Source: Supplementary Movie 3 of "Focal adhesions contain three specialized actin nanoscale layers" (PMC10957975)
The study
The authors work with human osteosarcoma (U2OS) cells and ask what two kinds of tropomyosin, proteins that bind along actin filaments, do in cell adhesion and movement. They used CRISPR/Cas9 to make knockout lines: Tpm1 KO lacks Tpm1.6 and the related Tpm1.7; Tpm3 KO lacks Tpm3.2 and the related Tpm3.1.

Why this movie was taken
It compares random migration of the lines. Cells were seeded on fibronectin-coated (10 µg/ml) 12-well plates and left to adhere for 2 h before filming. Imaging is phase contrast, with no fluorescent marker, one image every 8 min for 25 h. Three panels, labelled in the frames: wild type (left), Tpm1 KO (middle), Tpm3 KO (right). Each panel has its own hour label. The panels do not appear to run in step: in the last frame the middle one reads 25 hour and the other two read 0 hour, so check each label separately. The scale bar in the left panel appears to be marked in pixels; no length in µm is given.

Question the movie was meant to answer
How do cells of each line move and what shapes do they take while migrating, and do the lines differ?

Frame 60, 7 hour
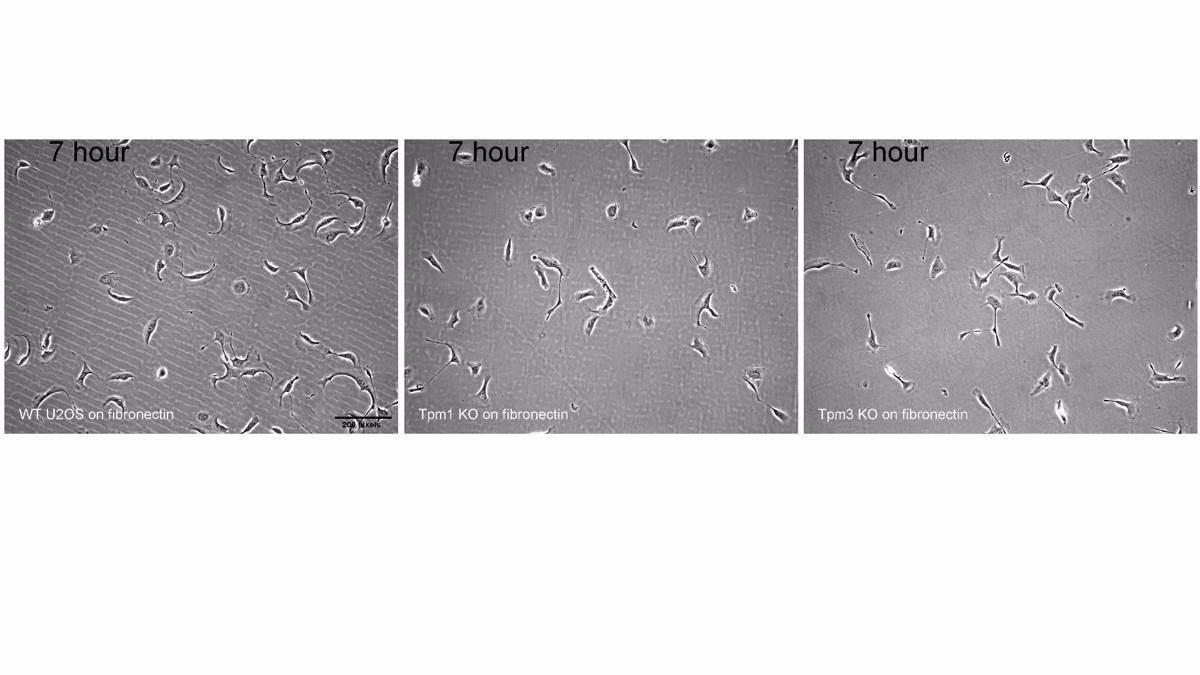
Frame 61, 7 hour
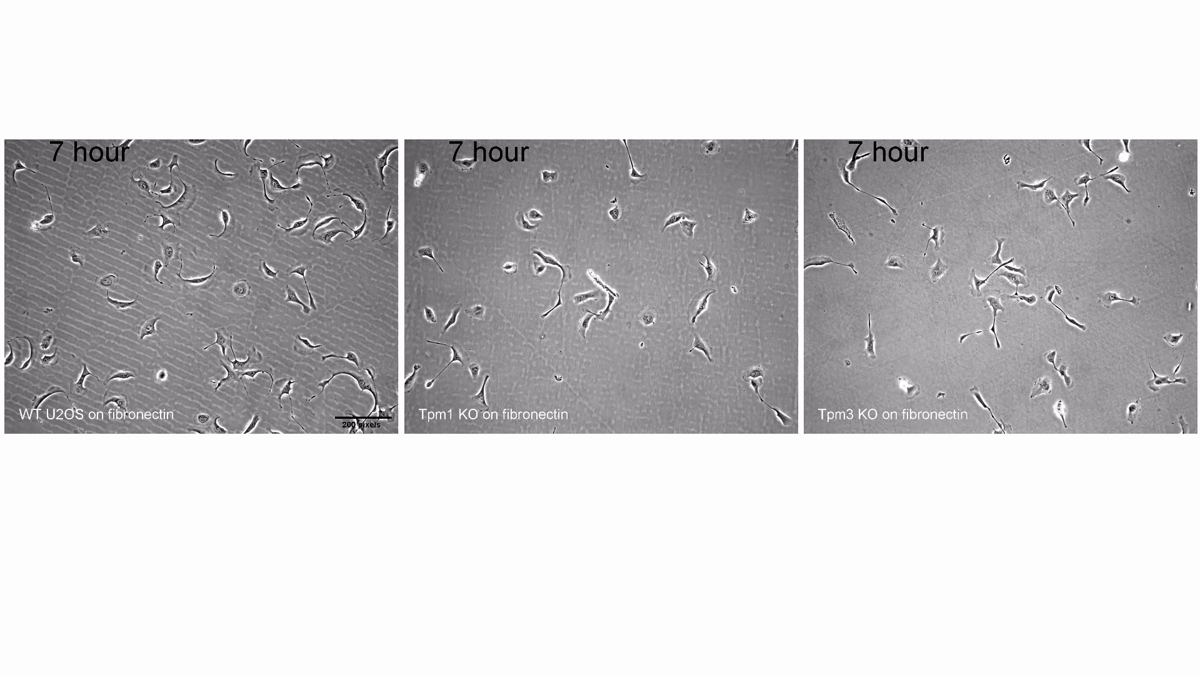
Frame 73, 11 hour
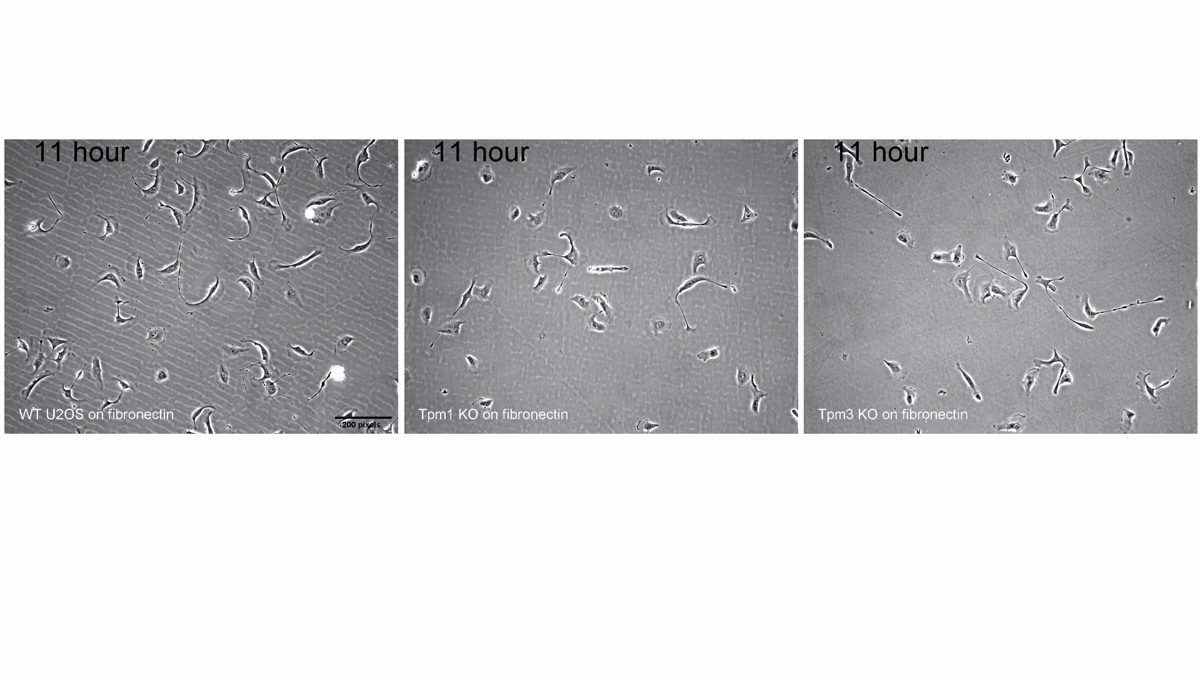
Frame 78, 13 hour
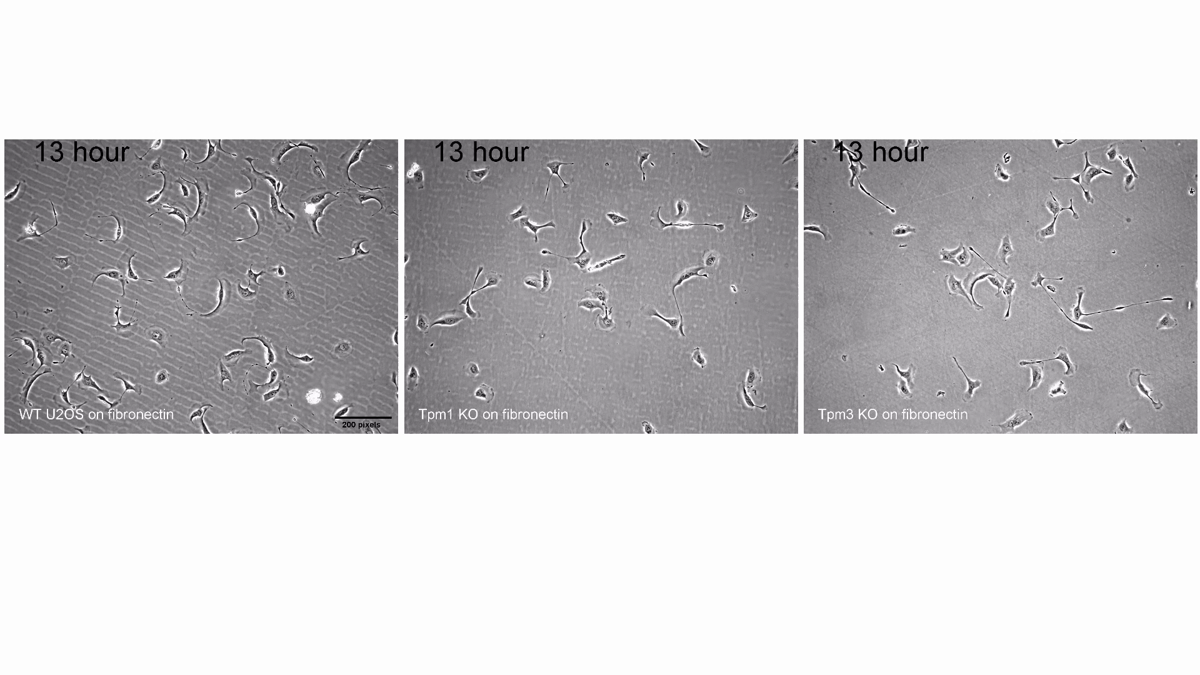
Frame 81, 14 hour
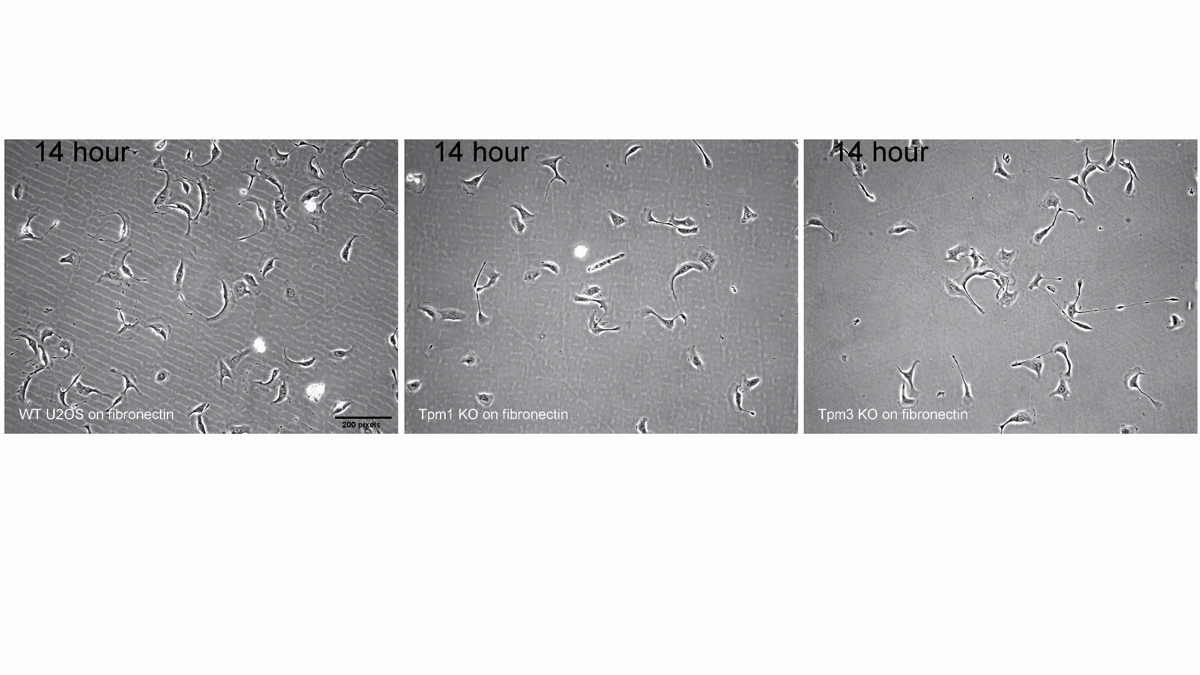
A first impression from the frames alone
A tail foot that lost its cell persists as a nearly immobile spindle for about ten hours, possibly an anucleate fragment. Around 7-9 hour this spindle is the swollen far foot of another cell's stalk. The connecting thread is no longer visible by about 15 hour. From then to 25 hour the spindle keeps almost the same place, length and tilt, while nearly every neighbour changes shape or moves. From about 21 hour a thin filament seems to run from its upper end toward the central cluster. A retracted or dying remnant would be expected to round up or shrink. A surviving attached fragment would mean rear adhesions without Tpm3.1/3.2 can outlast the tail itself and stay spread without visible help from a cell body. Fragment survival is known in other cell types. Whether this piece lacks a nucleus is my inference; it could be a whole quiet cell, or still be joined by a thread below resolution.

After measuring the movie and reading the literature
A cell lacking tropomyosin-3 splits in two
One cell lacking tropomyosin-3 pulled apart into two pieces on a thread that lasted about eight hours, and the piece taken for a lost foot sat still and then crawled off with a front and tail of its own.

What cannot be settled comes first. There is no nuclear dye or adhesion marker, and this is one event in one cell. Which piece has the nucleus, why they parted, and whether Tpm3 loss makes this commoner are untested.

The first reader saw a foot cut from its cell that stayed a still spindle to the end. The separation is real; the stillness to 25 h is not; 'foot' is uncertain and perhaps the wrong way round.

Only frames 40-114 carry the 25 h, as 50 distinct images. At 0-3 h the parent has a body on the left and a foot on the right. At 2.5-4 h the foot lets go and is drawn to the top of the body. At 5.5-6 h a neck forms between this upper blob and the longer lower part, which becomes the spindle. The thread beads, fades at about 14 h and by 15.5 h has drawn back to the spindle. The neighbour with the long beaded thread only touches it.

From 10 to 18 h the spindle's front tip stays within about 3 px. From 18.4 h a flat front opens away from the break, and by 25 h the centroid has moved 32 px, about a body length, with front and rear both advancing. A fixed mark moves 2 px or less. The late filament is the spindle's own tail.

So the spindle is a living, crawling piece. Its descent suggests that it holds the nucleus (0.55). Against this, no nucleus is visible in it though neighbours show theirs, its size is not decisive, and in another knockout cell a knot on a tail spread for a time. An anucleate foot stays possible (0.33).

Splitting was not the rule: of six tail pieces followed, one split and survived, one may have split late, and four were pulled back. No clear split was noticed in Tpm1 KO or wild type at 2 h sampling, but both also make long tails, so this is no control.

The paper reports long tails and failed retraction in Tpm3 KO and cites this movie. I found no account of splitting in the text passages, Fig. 3 or Supplementary Figs 4-5. Rear failure followed by rupture and a crawling remnant is known in endothelial cells, and rupture into motile cytoplasts in dendritic cells. What is left is a single new case, worth a nuclear dye through 5-7 h and a count per line.

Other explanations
1. Spindle is an anucleate tail foot (first reader). For: no nucleus seen; trailing end at 6-9 h; tail knots can spread; fragments elsewhere crawl for hours. Against: descent from the lower body part, size, late polarised crawling. 0.33.
2. Both pieces nucleated (binucleate cell or late-separating daughters). For: dumbbell at time 0, both pieces motile, no mitotic rounding seen in 0-6 h. Against: the first foot was drawn back into the body. 0.1.
3. Still joined by an unresolved thread. For: 0.5 h sampling, compressed video. Against: joint end returns to the spindle at 14-15 h and its tip later moves free. 0.07.
4. Drift, repeated frames or two objects confused. Against: fixed mark, and the spindle followed in every distinct image. 0.02.
5. Dying remnant. Against: new front, a body length of travel, no rounding. 0.02.
(Rivals 1, 2 concern which piece holds the nucleus; 3-5 concern whether separation and survival are real.)

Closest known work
Nearest: PMC4063953 (opened at passages). Endothelial cells that fail to release the rear elongate until the thin connection breaks; 'the fragment left behind migrated on the substrate for a few hours and then came to a halt'. Same: failed rear release, broken connection, motile remnant. Differs: there many cells, a bacterial effector and RhoA signalling; here one Tpm3 KO cell, and the order is reversed (still first, crawling later). What is left as new: one such event in a Tpm3 KO line.
PMC7842913 (opened at passages): the same phenotype through GEF-H1 and RhoA activation. Active RhoA is lower, not higher, in Tpm3 KO, so that mechanism does not carry over directly.
PMC7265309 (opened at passages): dendritic cells without microtubules or Lfc rupture into motile pieces; migratory cytoplasts in over 25% of Lfc-/- cells. Differs: amoeboid cells choosing among channels.
PMC7842960: abstract only.
PMC10957975 (source): tail retraction defect only.
Searches found no report of fission in Tpm3-deficient cells.

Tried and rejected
Two trackers failed: one took only the thickest part and jumped, one lost the spindle and moved to another cell. Used: a check (5.6-18.4 h) and a check (15.3-25 h), which agree on the front tip where they overlap. A second fixed mark in a check gave poor matches once cells crossed it and was not used. Area of the upper piece, and of the spindle while tied or touching others, could not be measured (merged outlines). A search for further splits in the Tpm3 KO panel turned up feet that were pulled back. WT and Tpm1 KO were inspected every 2 h only; no rate is claimed. Checks (missing module) and 12 (crop missed the bar) gave nothing.

